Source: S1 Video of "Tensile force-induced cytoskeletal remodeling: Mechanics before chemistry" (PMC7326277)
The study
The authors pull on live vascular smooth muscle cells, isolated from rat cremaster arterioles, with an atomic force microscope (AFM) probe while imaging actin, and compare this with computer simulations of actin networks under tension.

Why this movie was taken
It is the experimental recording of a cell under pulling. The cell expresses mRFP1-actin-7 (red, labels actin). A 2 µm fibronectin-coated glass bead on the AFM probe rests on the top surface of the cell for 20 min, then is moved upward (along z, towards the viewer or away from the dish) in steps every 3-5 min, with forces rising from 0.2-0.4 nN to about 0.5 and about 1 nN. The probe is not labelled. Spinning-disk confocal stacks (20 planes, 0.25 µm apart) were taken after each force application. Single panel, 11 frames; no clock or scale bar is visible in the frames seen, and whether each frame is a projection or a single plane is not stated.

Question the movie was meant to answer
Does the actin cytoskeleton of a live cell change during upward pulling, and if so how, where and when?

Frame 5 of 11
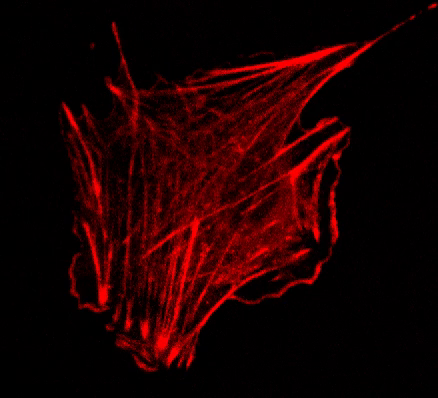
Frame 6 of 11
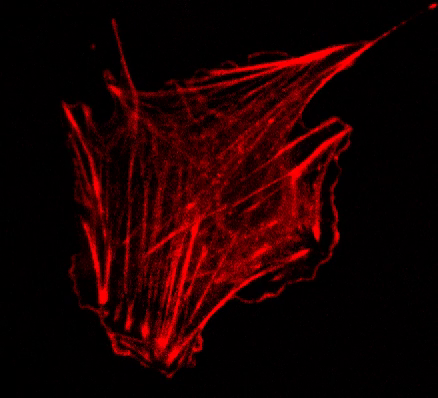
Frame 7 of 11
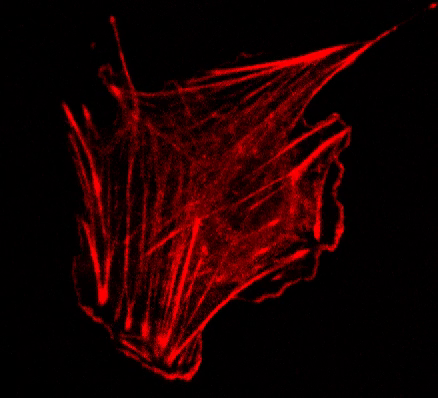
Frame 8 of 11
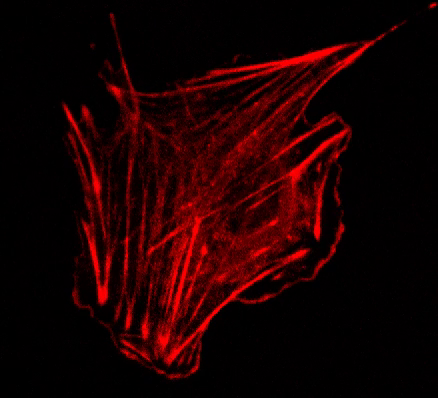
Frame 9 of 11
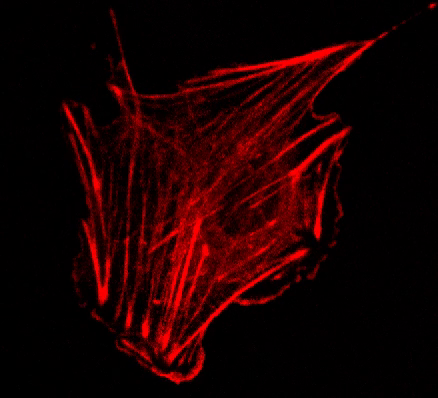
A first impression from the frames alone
Actin thins on one side of a central junction while it gathers on the other. Seen: beside the diagonal fiber a dark, mesh-poor area widens after frame 5 and remains to the end, and the diagonal fiber breaks within or next to it. From about frame 6, actin brightens just above the junction. The mesh nearer the concave edge holds its level. Known: actomyosin networks can contract into dense foci and leave depleted surroundings, and the study's simulations contract into a cluster even without a probe. Inference: the hole and the gathering may be two sides of one local contraction that draws mesh into the node. Other possibilities are local disassembly, an unlabelled organelle moving in, or cortex lifted out of focus near the unseen bead.

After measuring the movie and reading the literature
Actin hole opens beside a strengthening bundle
In one muscle cell being pulled upward, a roughly nucleus-sized patch of actin mesh faded while the neighbouring bundle and its upper end brightened, but no movement of actin from the patch into the bundle was detected.

What cannot be tested comes first: one live cell, no unpulled control, no nuclear marker, no probe coordinates and no separate planes. Cause is therefore open.

In that cell (1 of 1) the two changes are real. With shifts under 2 px, actin in a patch beside the diagonal fibre falls 38% (98 to 61 grey levels), while the patch above the junction rises from 96 to 132 and the steep bundle from 113 to 145. The cell interior falls only from 79 to 75 and the concave-edge mesh by 9%. Moving the boxes 500 times never reverses either change. The diagonal fibre develops a lasting weak point inside the dark area. The loss is the largest in absolute terms but not unique: 3 of 28 interior windows lose over a quarter, and the upper-left loses a larger fraction.

Two details need correction. Fading starts before frame 5, when the gathering has not begun; the bundle, however, is already rising, so "loss first" holds only against the gathering patch. And a dark oval exists from frame 1 and grows threefold while its original part stays dark. Its size is compatible with a nucleus, but nothing identifies it.

The proposed mechanism, mesh drawn from the hole into a node, is not supported. Structures move toward the node on the left and from above, but on the hole side motion is zero or slightly outward. The method detects a synthetic contraction. Long frame intervals could hide transfer, and display intensities cannot close a balance.

The bright side has a plainer reading. Figure 1 shows this cell flipped, and its side view shows bundle ends raised to the top of the roughly 5 um stack. Read along the movie's vertical axis, they fall at the bundle tip, the junction and the gathering. The axis is unlabelled, and the horizontal alternative fits less well but is not excluded. The gathering is probably the lifted, thickening bundle end, consistent with the alignment and brightening the paper reports.

The hole is visible in Figure 1c but not discussed in the passages read or in the rebuttal. Relatives are VSMC contraction under bead pulling, mesh-to-bundle conversion under the nucleus and stress-fibre thinning. What remains new is one example of one-sided mesh loss beside a strengthening bundle. Separate planes, a nuclear marker, probe position and unpulled cells would decide.

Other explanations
1. One local contraction drawing the hole's mesh into the node (reader's idea), about 12%. For: hole and gather anticorrelate (r -0.91), which is not common by chance (3.7% of 378 window pairs below -0.9), though any two monotonic trends do it; flow toward the node does exist on the left (median +0.57 px/frame) and from above (+0.95). Against: on the hole side it is -0.17 median, i.e. zero to slightly outward (finer run mean -0.38, median 0). The method recovered 1.19 of 1.35 px in a synthetic contraction. Hole loss (66-77k units) does not match gather gain (29k) or bundle gain (97k); 8-bit, partly saturated display data cannot close a balance. Limit: frames minutes apart and fading texture could hide transfer.
2. Cortex lifted out of the stack, about 25%. For: bundle ends reach the stack limit. Against: basal mesh should remain in a projection, but the frame type is not stated.
3. Nucleus or organelle moving in, about 15%. For: oval shape. Against: original oval does not refill, though its left rim brightens a little, 65 to 71.
4. Spontaneous remodelling unrelated to pulling: cannot be assessed without a control. Other windows also fade.
5. Bleaching, focus or drift alone, about 3%.
These overlap (2 and 3 with a and b), so the figures are not exclusive.

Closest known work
Nearest opened: PMC7326277 (source; passages and Fig 1): same cell; reports lifting, alignment, brightening; shows but does not discuss the hole.
PMC7877910 (opened, passages): myosin pulses turn cortical mesh into thin stress fibres, preferentially under the nucleus. Same: mesh-bundle reorganisation. Differs: ventral, unpulled cells; in the passages read, no lasting hole beside a loaded bundle.
PMC3526782 (opened, passages): FN-bead AFM pulling on arteriolar VSMC evokes contraction and zyxin at the bead. Differs: in the passages read, no actin clearing.
PMC3749209 (opened, passages): spontaneous 2-5 um stress-fibre thinning that lengthens in under a minute and is repaired. Relevant to the fibre gap; here the gap persists over 4 frames, and repair proteins were not imaged.
PMC9678364 and PMC6453879: abstracts only (simulated actomyosin clusters; AFM indentation with actin cap imaging).
Left as new: one example of a persistent one-sided mesh loss next to a strengthening bundle during pulling, without detected inflow.

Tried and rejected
Bleaching, gain, drift: rejected. Box-placement artefact: rejected, 500 of 500 jitters agree in sign. Hole as a translating object: not supported. Flow from hole to node: not detected, with synthetic and same-movie positive controls. Mass balance: not decisive. Uniqueness of the loss: not upheld. Hole leading the bundle: weak (36% versus 27% at frame 5). Side-view axis: y favoured, x not excluded. S2 and S3: not a test.

